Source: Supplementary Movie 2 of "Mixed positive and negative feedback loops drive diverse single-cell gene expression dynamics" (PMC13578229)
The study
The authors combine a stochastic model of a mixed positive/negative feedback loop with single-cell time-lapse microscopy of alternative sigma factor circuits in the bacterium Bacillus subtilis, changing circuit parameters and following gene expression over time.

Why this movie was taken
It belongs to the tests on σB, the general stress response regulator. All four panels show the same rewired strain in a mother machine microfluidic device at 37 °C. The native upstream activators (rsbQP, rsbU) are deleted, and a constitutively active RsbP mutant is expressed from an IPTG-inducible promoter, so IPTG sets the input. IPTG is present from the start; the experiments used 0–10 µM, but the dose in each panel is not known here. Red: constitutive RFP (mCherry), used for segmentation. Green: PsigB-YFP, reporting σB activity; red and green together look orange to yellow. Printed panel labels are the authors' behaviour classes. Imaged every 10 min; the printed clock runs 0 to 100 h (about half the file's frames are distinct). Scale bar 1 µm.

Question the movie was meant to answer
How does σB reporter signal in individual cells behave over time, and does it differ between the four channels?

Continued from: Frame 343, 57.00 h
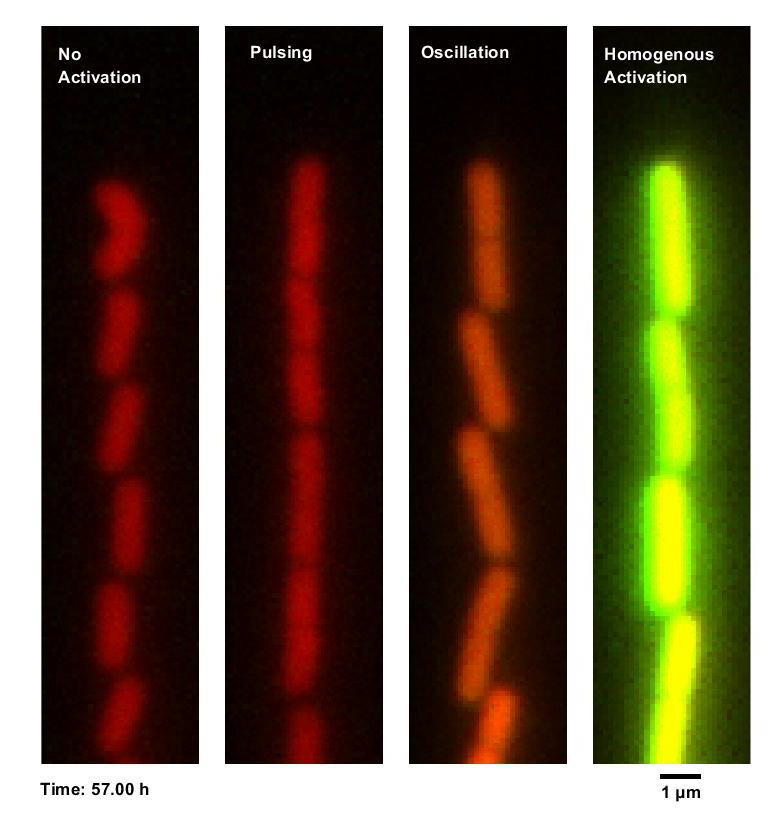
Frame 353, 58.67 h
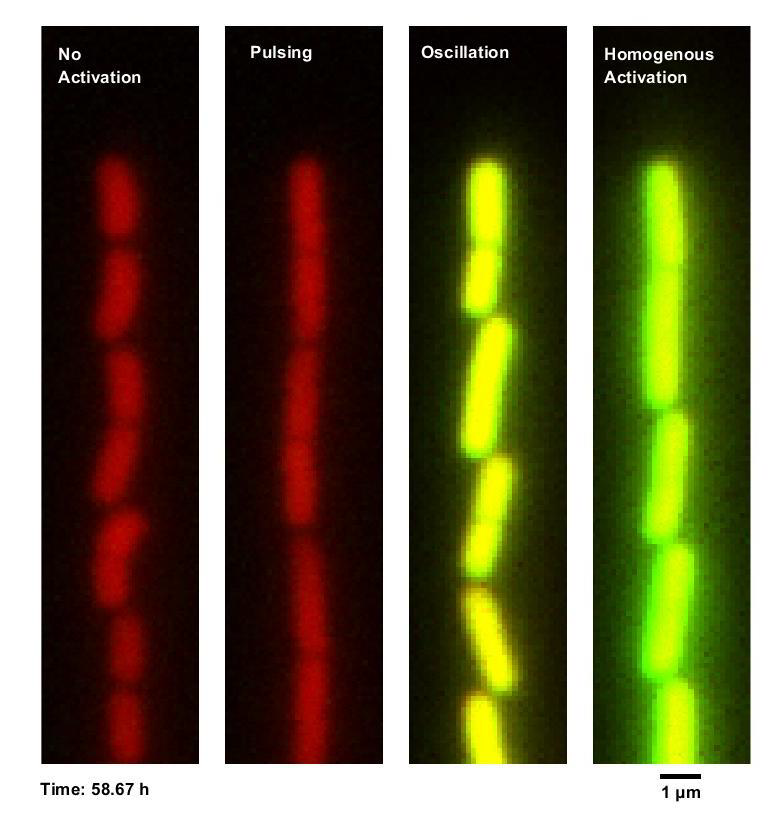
The oscillation circuit refires almost as one across the family: PsigB-YFP goes from low at 57.00 h to strong in every visible cell by 58.67 h. The mother and her newly separated sister lead, rising slightly by 57.33 h and clearly by 58.00 h. Two relatives farther along, probably sisters, start alike, but one lags at 58.33 h before catching up. A shared low phase probably reset RsbW and σB to similar levels, so relatives crossed the autoactivation threshold nearly together, with noise leaving only short delays. The rise takes about half as long as the preceding fall and outpaces growth dilution as the mother divides again. This onset comes about 6 h after the sustained activation near 52 h, but that one followed a brief peak by only about 2 h, so the spacing remains irregular.

In the last channel YFP remains high while mCherry weakens again, so that ratio fluctuates. The inactive mother divides at her bend and leaves straight daughters, supporting mechanical confinement. The pulsing lineage stays quiet.

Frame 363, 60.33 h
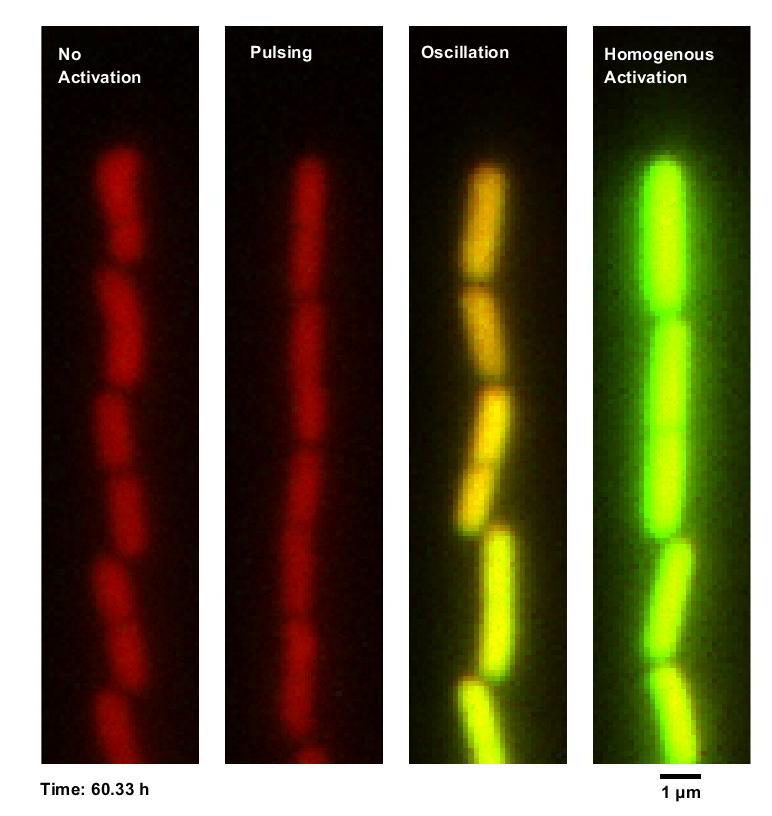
The oscillation circuit is leaving its shared peak branch by branch. The mother's PsigB-YFP stays strong through 59.33 h, is clearly weaker by 60.00 h and modest by 60.33 h, as she divides into a matching pair. She roughly doubles in length from 58.67 to 60.00 h, so once RsbW recaptures σB, dilution of existing YFP could explain much of the fade. Her earlier sister weakens too, but less by 60.33 h. The next branch lengthens nearly as much and divides, yet both daughters remain intense; either σB is still driving YFP there, or saturation hides a higher starting level. A common rise therefore does not enforce a common fall. This peak is also shorter than the mother's previous one, which lasted over 2 h.

In the last channel, YFP is still strong and especially intense at the closed end, where the mother lengthens only about 1.5-fold in 1.67 h, again slower than the oscillating mother. The inactive and pulsing lineages grow without visible YFP.

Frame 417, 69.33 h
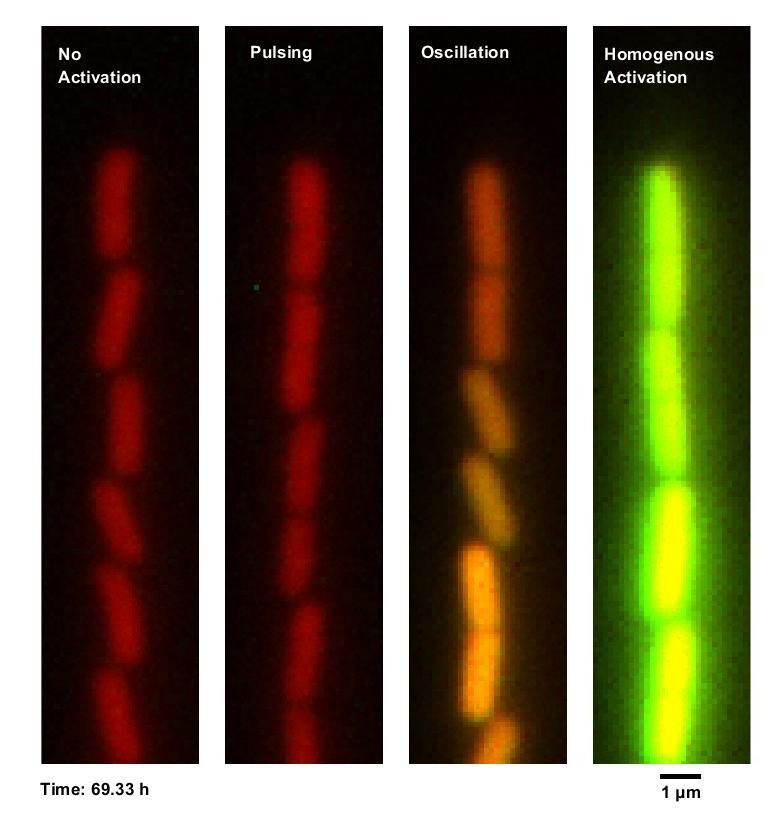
The oscillation circuit runs through two more activations in the mother, spaced about 4 h apart. Her PsigB-YFP falls to a low near 61.7 h, shoots up to a peak at 62.67 h, is already falling by 63.33 h and low by 65 h, is strong at 66.33 h, then fades through 68.00 h to low at 69.33 h. Both peaks are lower and briefer than the shared one at 58.67 h. Such short cycles suggest that the time for σB autoactivation to escape RsbW varies from cycle to cycle, rather than following a fixed clock.

The file has also desynchronised. At 62.33 h the mother rises while her immediate neighbour stays low and a pair beyond is intense. At 66.33 h the four closed-end cells are strongly on beside low neighbours, which are probably descendants of the mother's recent sister. By 68.00 h most visible cells are on, and by 69.33 h the closed-end pair is lowest. The brightest pair then also has more mCherry, so its extra brightness is not all σB output.

In the last channel YFP varies between cells but none switches off. The inactive and pulsing lineages show no YFP.

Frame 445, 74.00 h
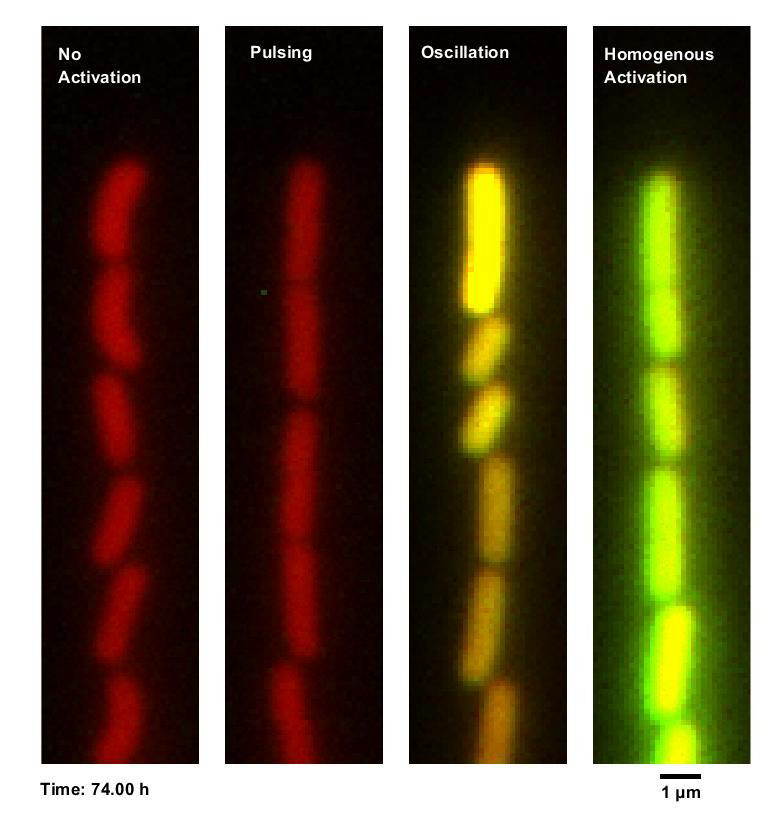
The oscillation circuit completes another activation. The mother's PsigB-YFP is low at 69.33 h, intermediate from 70.00 to 71.67 h and strong by 72.67 h, about 6 h after her previous strong phase. That delay recurs despite occasional shorter cycles. All four closed-end cells, probably the daughters of the mother and her recent sister, are high then, while the adjoining branch is still low, so synchrony again follows recent ancestry.

The family then splits within 40 min. The mother stays intense through 74.00 h, but her newest sister and the two cells beyond weaken by 73.33 h. The mother lengthens about 1.5-fold after 72.67 h without dividing, whereas her sister nearly doubles and divides. Faster dilution could explain part of the sister's fade, with RsbW probably recapturing σB there sooner. The mother's mCherry also rises, so her brightness is not all σB output.

In the last channel YFP dips by 74.00 h, but no cell switches off. The inactive and pulsing lineages stay dark.

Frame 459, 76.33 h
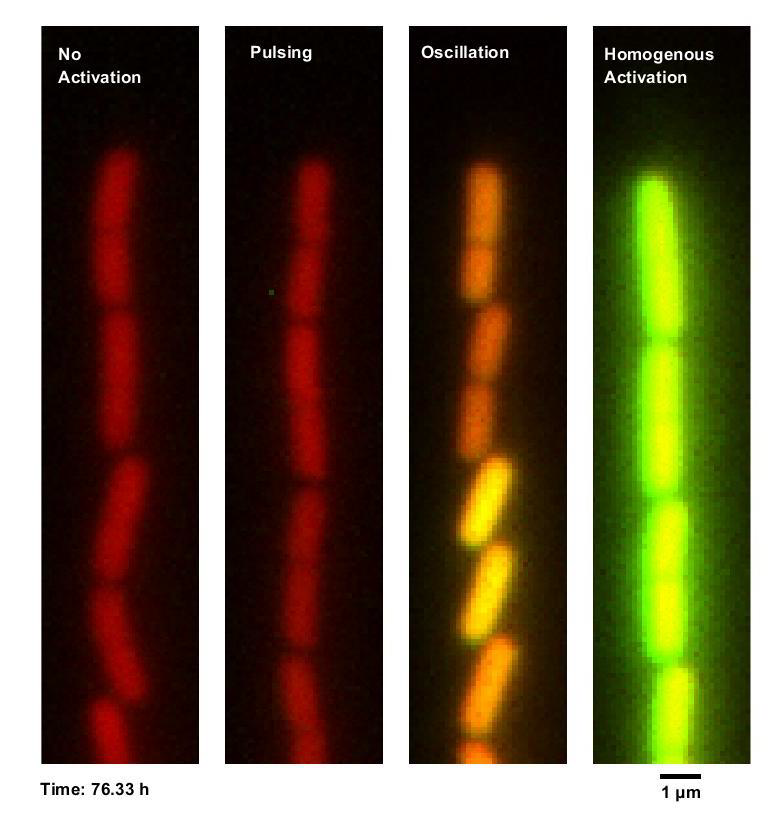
The oscillation circuit ends the mother's activation while σB output persists or returns in her relatives. She divides by about 74.5 h into an intense pair, and both halves weaken by 75.33 h. Her lineage keeps fading to 76.33 h, when the four closed-end cells are the dimmest in the file. She and her descendants elongate about 2.4-fold after 74.67 h, so dilution of existing YFP, with RsbW probably holding σB, could explain this fall. Her sister from that division dips only partly by 75.33 h and yields two daughters that are brighter again by 76.33 h. Growth would only dilute YFP, so its synthesis must have resumed there.

The short pair beyond them, weakened at 74.00 h, is bright again by 74.33 h, so their dip was brief. mCherry rises too, but YFP rises more; adjoining relatives lose YFP meanwhile, arguing against a shared IPTG change.

In the last channel a single cell near the closed end falls below display saturation at 74.00–74.67 h and recovers by 75.33 h, as the lineage's wider dip reverses. Even there σB output is not lost. The inactive and pulsing lineages stay dark.

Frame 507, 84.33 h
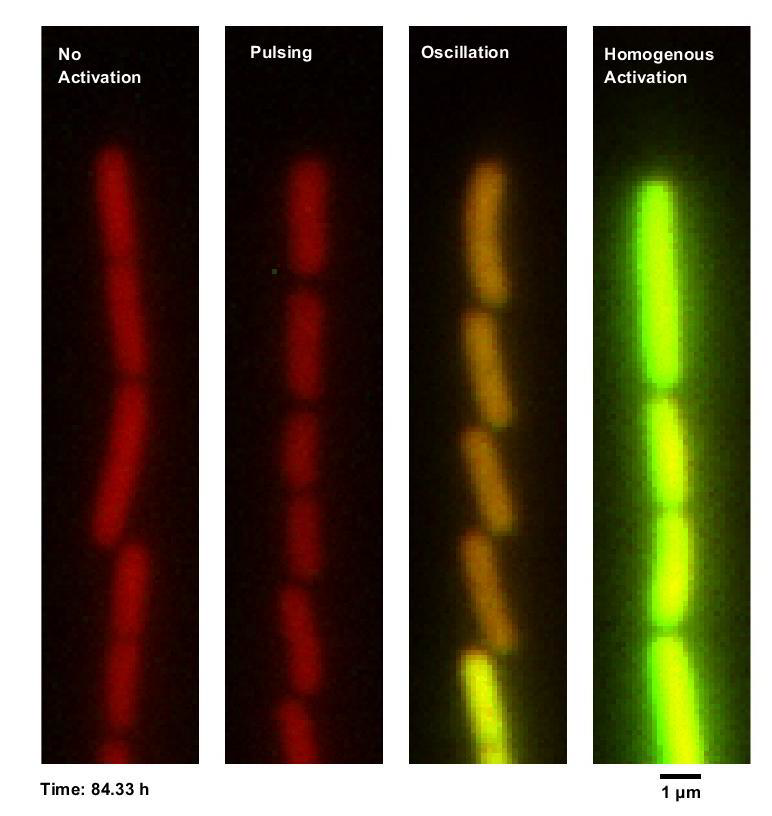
The oscillation circuit drives the mother through two more σB activations. Her PsigB-YFP is modest at 76.33 h, strong by 77.33–78.00 h, weaker by 79.00 h and very low near 81.33 h, then strong again at 82.33–83.00 h. The strong phases beginning near 72.0, 77.3 and 82.3 h are thus about 5 h apart, a run of more even cycles.

The four dim closed-end cells of 76.33 h probably split: the mother and her sister surge while the adjoining pair loses YFP. At 83.00 h her family is again on beside an almost YFP-free relative, so autoactivation outruns RsbW in one branch but not another.

By 84.33 h four closed-end cells have faded alike, while the next cell remains bright. Their mCherry has dropped too, so RsbW capture and YFP dilution may not explain the whole fade.

The pulsing mother and her newest relatives make a very faint activation: YFP rises about threefold above background at 78–79.3 h and is gone by about 81 h, less than a tenth of the first pulse. RsbW probably recaptured σB before autoactivation ran far. The inactive lineage shows nothing similar, and the last channel's cells stay strongly on despite a modest dip near 80–81 h.

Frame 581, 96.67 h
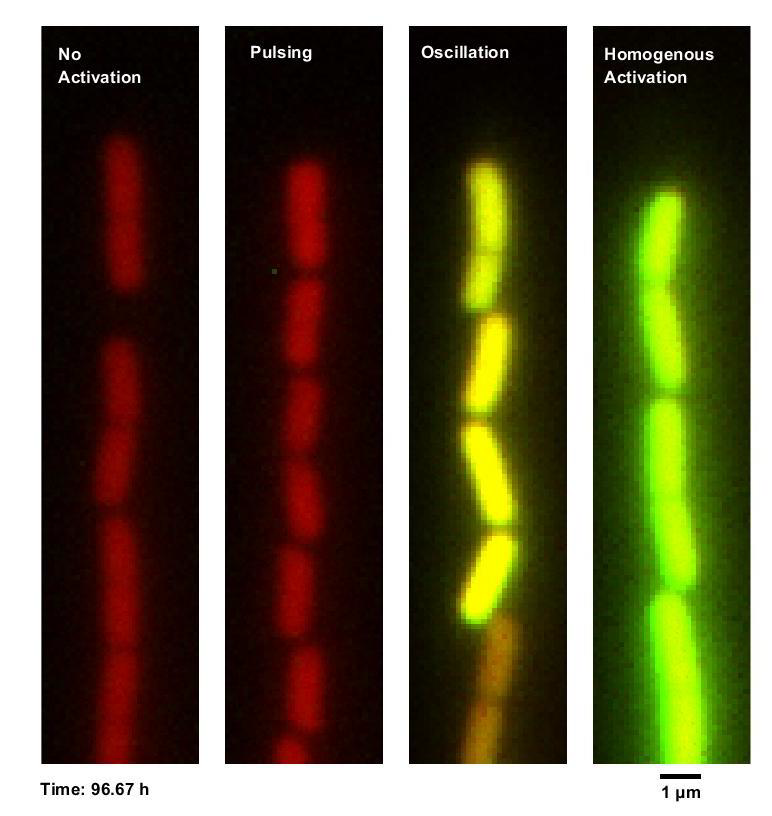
The oscillation circuit completes two closely spaced activations, then passes through another shared low phase and refires across most of the family. The mother's PsigB-YFP is strong at 86.33–88.00 h, sags to intermediate near 89.0 h, is strong again at 89.67–90.67 h, low at 92.67–94.67 h and strong at 96.67 h. Successive onsets are thus only about 3.3 h and then 7 h apart. mCherry also rises at 90.67 h, so the rise in YFP may overstate the change in σB.

At 92.67 h the four closed-end cells, probably her recent descendants, are low beside intense relatives. By 94.67 h every visible cell is low, probably partly because growth has pushed those bright relatives out. A pair farther along the file fires first, by 95.67 h. The mother instead makes a weak rise at 95.33 h that sags by 96.00 h, and surges only at 96.67 h, when five cells are on while the next pair stays modest. As at 57–58.67 h, recent shared ancestry probably aligns RsbW and σB levels, but here escape is spread over about an hour and the mother is not the leader.

The inactive and pulsing lineages show no clear YFP pulse, and every cell in the last channel stays on.

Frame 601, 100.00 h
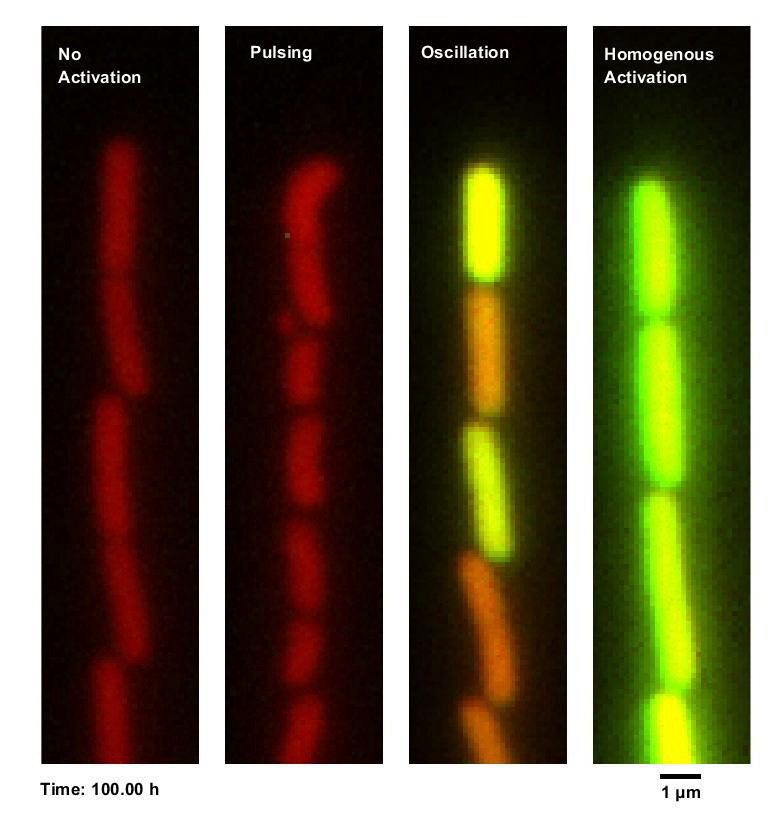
The oscillation circuit eases only partly in the mother, while relatives farther along lose σB output, and then it refires in individual cells. Her PsigB-YFP is strong through 98.00 h, dips by roughly a quarter at 98.67–99.00 h and is already recovering at 99.33 h. The deeper dimming runs down the file as growth pushes brighter relatives out, and fits RsbW recapturing σB while division dilutes YFP. By 100.00 h the mother is intense again, about 3 h after her previous onset, another short cycle. Her probable sister, which matched her 40 min earlier, is now low. The next two cells, also probably sisters, split the same way, one gaining YFP while the other fades. The mother's mCherry rises too, but a shared IPTG or illumination change would not separate newborn sisters, so noise in free σB or RsbW is more likely.

The pulsing mother curves, probably under confinement, without YFP. Over 100 h, the file shows a silent lineage, one with rare pulses, one with recurrent but irregular activation, and one always on; the always-on lineage is again unbroken here.

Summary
In this rewired circuit, active RsbP dephosphorylates RsbV, which draws RsbW away from σB. σB then transcribes *rsbV-rsbW-sigB*, making more of itself and of its inhibitor, and RsbW rephosphorylates RsbV (known from other work, PMC10431680). PsigB-YFP shows four behaviours. One lineage grew without visible σB output. A second fired rarely: cells lit from about 10 to 12.67 h, one descendant refired at 13.33 h with smaller rises in other branches by 15 h, another pulse came at 40–44 h, and a very faint one at 78–80 h. A third repeatedly switched on and off, with about 20 rises of varying height in its mother over 100 h; deep lows came 3.3–9.0 h apart, averaging about 5.9 h. Rises outpaced growth dilution, so they required new YFP synthesis, probably driven by autoactivation. Falls, such as 54–57 h over about two generations, fit RsbW recapturing σB while growth diluted YFP; the pulsing lineage's YFP likewise decayed about as fast as it grew. In the fourth, every visible cell stayed on, with modest dips around 54 and 74 h.

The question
Yes, σB reporter behaviour differs between channels: silent, rarely pulsing, recurrently activated and continuously on. The movie answers this clearly for the displayed lineages. The 0 and 100 h frames show the silent and always-on extremes; 10–13.67 and 40–44 h show pulses; 2.7–8.67, 54–58.67 and 82–91 h show repeated switching. It answers only partly whether the third behaviour is a true oscillation: activation recurs, but intervals and heights vary widely and one mother lineage gives no dominant period. It cannot show that IPTG dose causes the differences: doses are unknown and each class has one example channel. Saturation may hide fluctuations in bright cells.

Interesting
1. Oscillating relatives share phase, then lose it. The family rose together at 57–58.67 h, whereas probable sisters split within 40 min by 100 h. A shared low phase may reset RsbW and σB levels. Confidence is high in the pattern, low in the mechanism. Test by measuring sister phase correlations against time since division, with tagged RsbW and σB.

2. σB output and slow growth go together. Always-on cells elongated at about 0.3 per h (doubling in over 2 h) against about 0.7 per h (1 h) in the silent and pulsing lineages. The oscillating file slowed to about 0.4 per h when its mother was strongly on and sped to about 0.6 when she was low. σB or its regulon may cost growth, or slower growth may help σB products accumulate, making a further feedback. Confidence is high in the association, low in direction. Test growth across IPTG doses, with a *sigB* deletion that still expresses RsbP.

3. Always-on cells' mCherry fell below display saturation from about 41 h, then fluctuated while YFP stayed strong. Competition with σB for RNA polymerase is one guess, but modelling suggests the circuit's negative feedback buffers such competition (PMC5207722), and mCherry was lower when these cells grew faster (44–47 h) than slower (54–57 h), so dilution may contribute. Confidence is low. Test with raw intensities, a second housekeeping reporter and single-colour controls.

